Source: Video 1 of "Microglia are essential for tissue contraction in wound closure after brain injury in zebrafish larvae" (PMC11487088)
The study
The authors stab the optic tectum (part of the midbrain) of living zebrafish larvae with a fine insect pin, then use live imaging, drugs, mutants and modelling to study how the brain tissue responds over the first day and what microglia do in it.

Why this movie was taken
It is part of the basic description of the wound. An injured 4-day-old Tg(h2a:GFP) larva is shown, with no drug treatment mentioned. GFP labels cell nuclei, shown in grey. Single panel, confocal time-lapse. Numbered coloured circles and trails are tracks of individual neuronal nuclei, followed by hand; colours only tell tracks apart. A white circle marked R is not explained. The wound is not marked in the frames. One frame every 15 min; the printed clock (h:min) runs from 00:00 to 18:30. Such recordings were made from about 4 to 22 hours after injury, so 00:00 is probably not the moment of injury. Scale bar 20 µm.

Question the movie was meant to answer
What happens to the wounded tissue over this time, and do the tracked nuclei change position, and if so, how?

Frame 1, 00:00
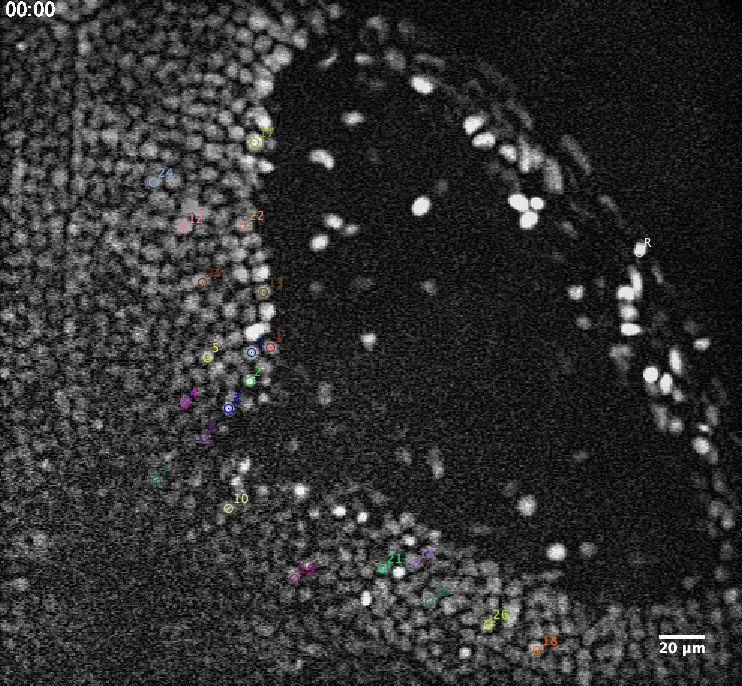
We are looking at one half of the optic tectum, the midbrain area that receives retinal input, in a living 4-day-old larva. H2A:GFP marks chromatin, so every cell appears as its nucleus only. Neuronal cell bodies pack tightly into the periventricular layer, which runs beside the midline and curves around the deep and caudal side. These neurons send axons and dendrites into the neuropil, the large region that looks almost empty because processes carry no nuclear label. It is therefore probably not a hole made by the pin. In uninjured larvae the neuropil is also sparsely populated, by superficial inhibitory neurons (PMC5777135); its scattered nuclei here may be such neurons, glia, microglia or other immune cells, which the label cannot separate. Thin, elongated nuclei at the outer border probably belong to skin or meningeal covering.

Postmitotic neurons normally hold fairly stable positions, so tracking their nuclei tests whether injury makes the surrounding tissue move, and whether it does so collectively.

Hours have probably passed since the stab. The neuronal layer is mostly intact, but nuclei thin out and the border is ragged where its two arms meet, around tracks 6 and 10. The outer border beside R is disordered too, with bright nuclei stacked out of line. Either could be the wound; the outer border is likelier, because in other injured larvae of this study (Videos 2 and 4) mpeg1-labelled microglia and macrophages gather at that side of the neuropil. Small, very bright nuclei could be dying cells with condensed chromatin, but healthy compact nuclei look similar. One frame cannot show movement.

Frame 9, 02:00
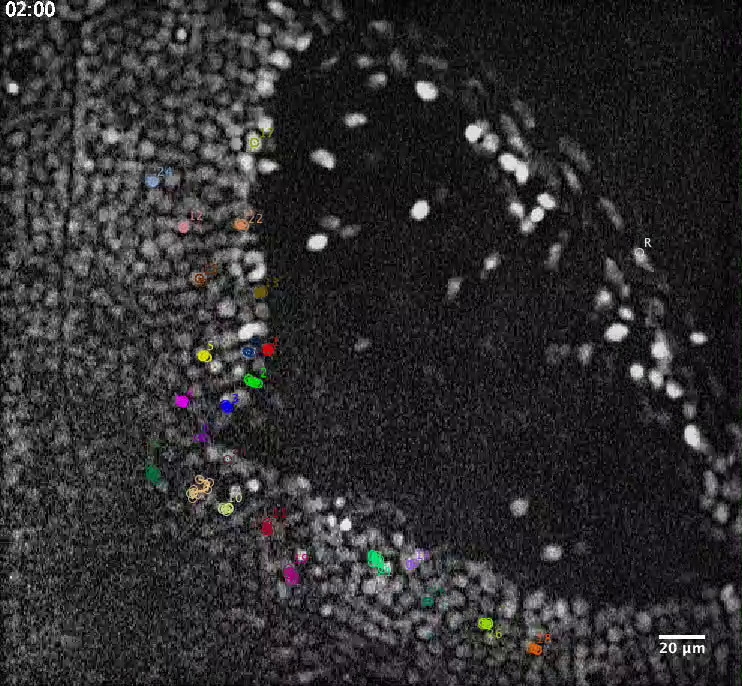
The neuronal layer hardly rearranges in these two hours, with local exceptions near the junction of the two arms. Most tracked nuclei, including distant 17, 24 and 12, shift by only 1-2 µm, much of it a shared drift of the specimen. Beyond that, nucleus 8 wanders several micrometres at the junction without clear direction, while 21 in the caudal arm steps about 5 µm toward the junction and neuropil, mostly in the first half hour. This could be early relaxation of strained tissue, but it is not yet a collective flow.

The ragged border at the junction now carries a more continuous row of nuclei. Cells may be closing in, but a slight focus change could also have revealed them, since several neuropil nuclei vanish too.

The lateral cells are livelier: a stacked row of nuclei breaks up between 00:15 and 00:45, and elongated nuclei later appear deeper in the neuropil. These may be migrating microglia or other immune cells; H2A:GFP cannot tell.

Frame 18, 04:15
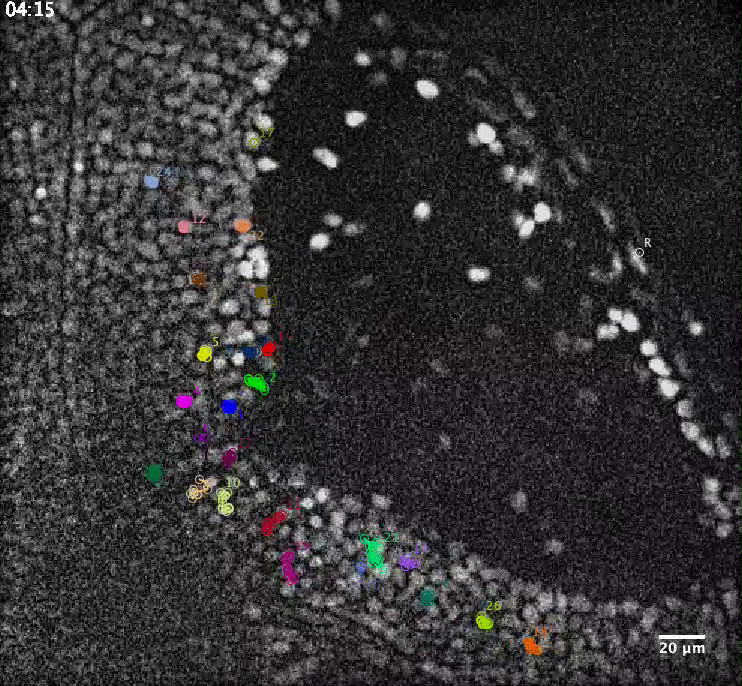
The neuronal tissue around the junction of the two arms now begins to move as a group, slowly and locally. In the caudal arm, neuronal nuclei 10, 11 and 19 shift by roughly 6-8 µm from about 02:30 on, and 21 drifts the same way: out of the deep layer, toward the neuropil. In the midline-side arm, nucleus 2 edges about 3 µm laterally into the neuropil border, while 1, 3 and 4 move less than about 3 µm. Farther along the caudal arm, 26 and 18 move only about 2-3 µm, while 12, 17 and 24 stay put, so specimen drift cannot explain this gradient.

Because neighbours move in similar directions at a few µm per hour, the neurons are probably being carried by deforming tissue rather than migrating individually. Something in or beyond the neuropil may be pulling, or swollen tissue behind may be pushing; nuclei alone cannot say which. Nucleus 8's trail does not lengthen, so it adds nothing.

Laterally, bright nuclei settle into single file by about 03:30, through cell rearrangement or a slight focus change.

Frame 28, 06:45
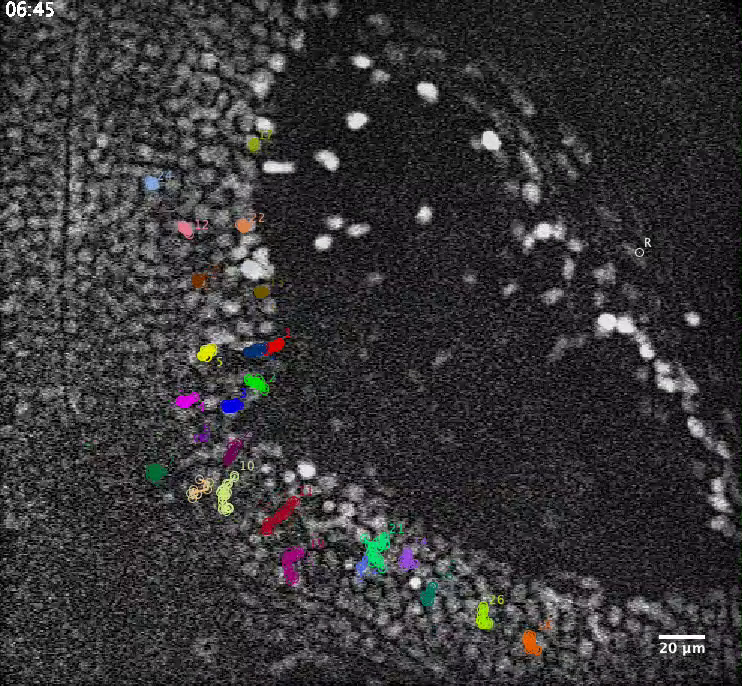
The neuronal layer on both sides of the junction is now being drawn or pushed toward the neuropil, so the slow flow has spread into the midline-side arm. There, 1, 3, 4 and 9 begin to shift laterally, by roughly 3-5 µm. In the caudal arm, 10 and 11 advance another 8 µm or so, while 26 moves about 5 µm and its outer neighbour 18 about 3 µm. Nuclei 17, 22 and 24 barely move, and a few isolated neuropil nuclei drift by 1-2 µm the opposite way from the caudal arm, so specimen drift is not the cause.

The two arms converge on the neuropil rather than on their junction, so damage in the neuropil or at its outer border fits better than a wound at the junction. The graded, shared motion still suggests passive transport by deforming tissue, with pull and push both possible.

Near the lateral border, fainter nuclei change shape and position between frames, as motile cells might, though focus changes contribute.

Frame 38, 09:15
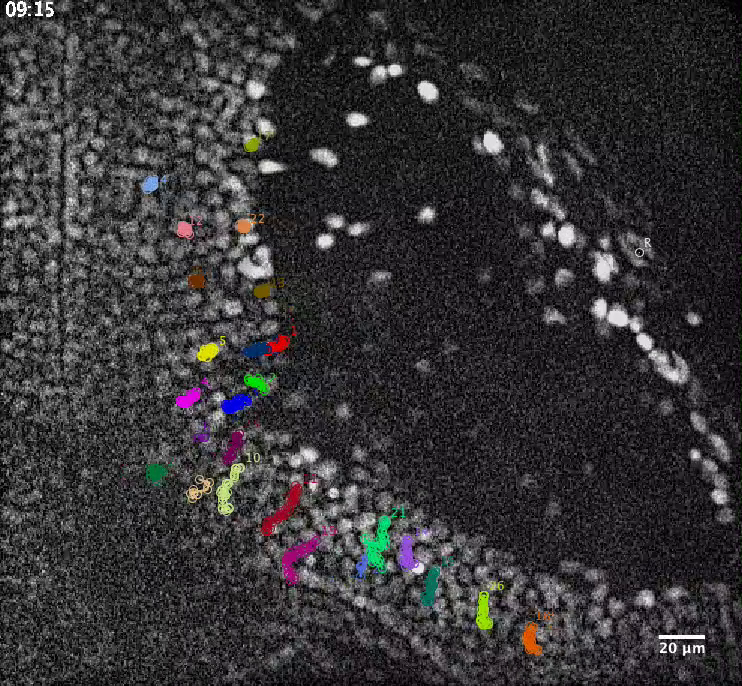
The neuronal layer keeps flowing toward the neuropil, but the fastest movement has shifted along the caudal arm. Nuclei 10 and 11 slow to about 4-5 µm over this interval, roughly half their previous advance, while 19 and 21 each move about 8 µm and 26, farther along, about 5 µm. In the midline-side arm, 1 and 3 advance only about 2-4 µm, and 17, 22, 12 and 24 stay nearly fixed. The trails of neighbours remain nearly parallel, which still favours neurons being carried in a deforming sheet over neurons migrating individually. Slowing nearest the junction could mean that tissue there is becoming compacted or that the driving force is easing.

At the lateral border, the arched cluster of bright nuclei disperses, and from about 07:30 nuclei gather in the break in the outer row, leaving it more continuous. Surface or immune cells may be resealing a damaged edge there, making the lateral neuropil another candidate wound site, although cells entering the focal plane could contribute.

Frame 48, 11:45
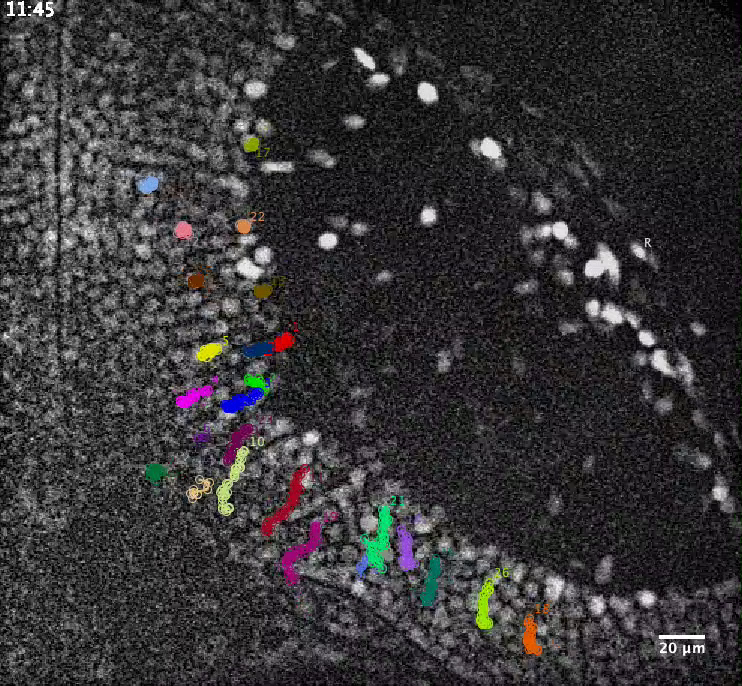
The neuronal layer keeps moving as one deforming sheet, and the neurons beside the junction are again among the fastest. Nuclei 10 and 11 advance about 7-9 µm, up from 4-5 µm, so their earlier slowdown was temporary and does not support compaction or a fading force. Nuclei 19, 21 and 26 follow with about 4-7 µm, and 18 with about 3 µm. The midline-side arm is picking up next to the junction: 3 and 4 move about 5-6 µm laterally, while 1 moves only about 2 µm, and 12, 17 and 22 stay fixed.

The neuropil-facing border at the junction advances with the tracked nuclei, so the neuronal layer is encroaching on the neuropil. This fits contraction or volume loss there, but pushing from behind remains possible.

At the lateral border, bright nuclei regroup around a persistent irregular cluster, perhaps as motile immune cells. The row briefly fills near 10:00, then gaps reopen, which weakens my suggestion of steady resealing, though focus changes contribute.

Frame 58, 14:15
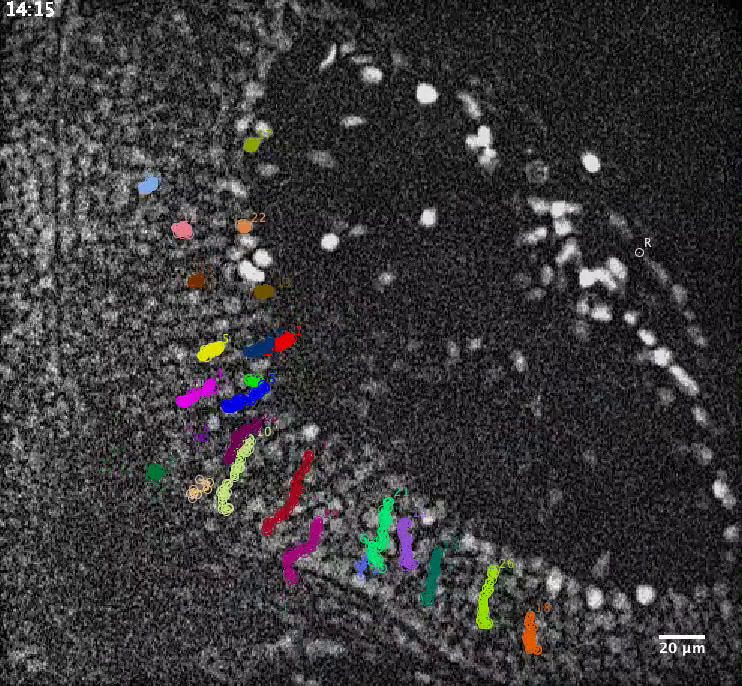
The neuronal layer is still being carried toward the neuropil, but the flow has slowed unevenly. Nuclei 10 and 11 advance about 4-6 µm, down from 7-9, while 19 and 18 move only about 2 µm and 1 has nearly stopped. Nucleus 26 keeps its pace at about 6 µm and 3 adds about 4 µm, so the flow has not stopped. Rostral nuclei 17 and 22 stay fixed, as do the round nuclei in the rostral neuropil, so the movement of the tracked neurons remains confined to the caudal part. Given the earlier brief slowdown, I would not yet call this a fading force.

The caudal arm moves rostrally and the midline-side arm laterally, so both head broadly toward the lateral border, where R stays fixed while nuclei beside it shift. R may be a reference point, perhaps near the wound; this favours a lateral wound over the junction.

There, the bright cluster opens into a loose chain by 13:30, then bunches again by 14:15. This could be motile immune cells, with focus changes contributing. Whether they pull on the tissue cannot be seen.

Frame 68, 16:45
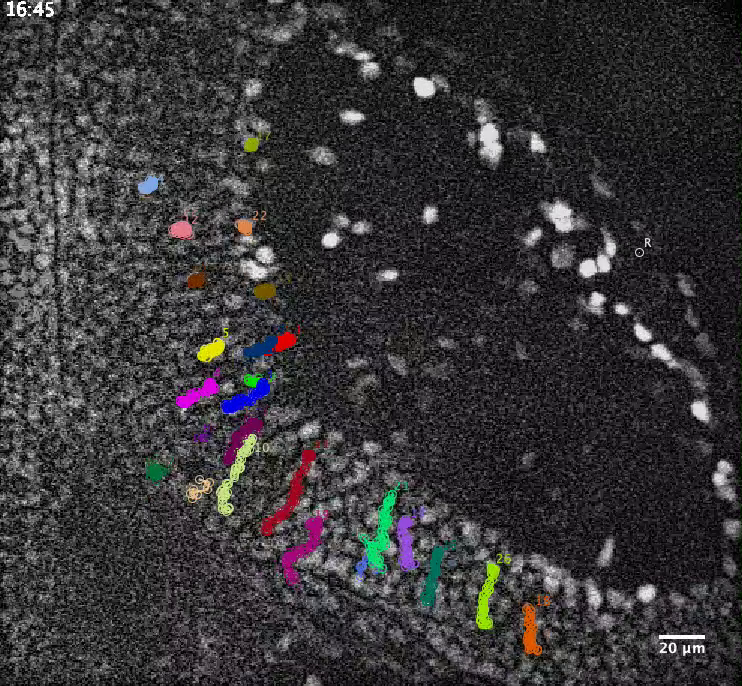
The neuronal layer has almost stopped flowing, and it holds the position it has gained. Nuclei 10, 11, 3, 19 and 1 show about 1 µm or less of net advance in two and a half hours and 26 about 1 µm, while 21 and 18 add about 3 µm, mostly before 16:00. The layer's neuropil-facing border is also nearly stationary. Slowing is now widespread, unlike the earlier local pauses, so the driving force has probably weakened or come into balance with the resistance of compacted tissue. No tracked neuron springs back, suggesting a lasting rearrangement or a force still holding the layer.

The lateral cells remain active while the neurons stall. Near R, the loose chain draws into fewer, tighter clumps, and several fainter nuclei on its inner side disappear. Motile immune cells could be gathering or leaving the focal plane; their continued movement without neuronal flow means motility alone does not explain the displacement.

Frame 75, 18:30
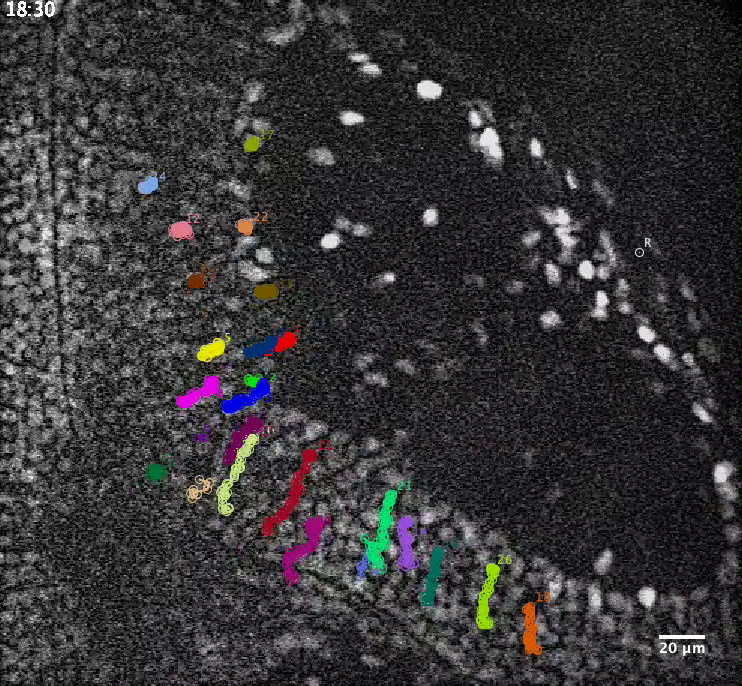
The neuronal layer has come to rest and keeps its new shape: no tracked nucleus advances by more than about 1-2 µm, and the neuropil-facing border holds. Over the whole movie, 10, 11 and 21 were displaced by roughly 31-37 µm, 19 by about 27, 26 by about 24, 18 and 3 by about 18-20 and 1 by about 10, while 17, 22 and 12 stayed within a few micrometres. This gradient fits neurons carried passively by tissue closing toward damaged neuropil, but pull versus push remains undecided, as does whether a force still holds the layer.

Cells near R remain active. The large bright clump loosens into a chain, reversing the earlier tightening. One nucleus appears on its inner side by 17:30 and stays, while another appears rostrally at 18:00 and seems to shift about 9 µm toward the cluster in 15 min. That speed suits motile immune cells, including perhaps microglia, but H2A:GFP cannot identify them.

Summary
The injured optic tectum reshapes as tissue. Neurons of the periventricular layer shift together toward the neuropil, which contains their processes but few nuclei. During the first two hours (00:00-02:00) the layer hardly changes. From about 02:30 caudal neurons near the junction of the two arms move as a group, and from about 04:00-05:00 the adjacent midline-side arm follows. Flow continues at roughly 1-3 µm per hour, uneven from nucleus to nucleus, until about 14:15, and has nearly stopped by 15:00-16:00. The layer keeps its new shape to 18:30, without visible recoil. Nuclei 10, 11 and 21 end about 31-37 µm from their starts, 19 about 27 µm, 26 about 24 µm, 18 and 3 about 18-20 µm, and 1 about 10 µm, while 17, 22 and 12 stay within a few micrometres. Similar paths of neighbours and this gradient suggest that deforming tissue carries the neurons. Lateral cells near R keep rearranging throughout, including after the neurons stall. Healing in other tissues can involve contraction, but no force is visible here.

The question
The tracked neurons do change position. Caudal nuclei move rostrally and midline-side nuclei laterally, so both encroach on the neuropil, while rostral nuclei stay put. The displaced nuclei all end nearer to R, by about 10-32 µm, but their paths aim at the middle of the neuropil rather than exactly at R. The movie answers this clearly: the trails at 04:15, 09:15 and 14:15 show the build-up, and 16:45-18:30 the plateau. What happens to the wound itself is answered only partly. The converging paths suggest tissue closing toward damage in the neuropil or at its lateral border, where mpeg1-labelled microglia and macrophages gather in other injured larvae of this study (Videos 2 and 4), but the wound is unmarked and no gap is seen to seal. Without an uninjured control, injury cannot be proved as the cause, and nuclei alone do not reveal the force or microglial involvement.

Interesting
1. A few neuropil nuclei, those nearest the middle, drift about 2-5 µm laterally or caudally by 14:15, then slow, while more rostral ones hardly move. Since the caudal neurons advance rostrally, both sides may converge on a contracting region, favouring pull over simple pushing from behind. Moderate confidence in the drift, low in the cause. Test: volumetric tracking, and laser cuts in front of and behind the layer to measure recoil.

2. Bright nuclei repeatedly cluster and spread inside the lateral border near R. They may be microglia or other immune cells at the wound, as their place matches the mpeg1-labelled gatherings in the sibling movies. Moderate confidence in the rearrangement, low in identity. Test: image microglial, macrophage and neutrophil reporters with H2A, then remove each population and measure neuronal displacement.

3. A dark, line-like boundary becomes visible behind the caudal arm from about 02:00, and between about 04:15 and 16:15 the midline shifts up to 9 µm away from the neuropil rostrally but only about 3 µm farther caudally, while tracked rostral nuclei stay almost still. The layer may be separating from what lies behind it and the medial tissue stretching, or depth and tilt may have changed slowly. Moderate confidence in the shift, low in the cause. Test: membrane and ventricle labelling in full depth stacks.

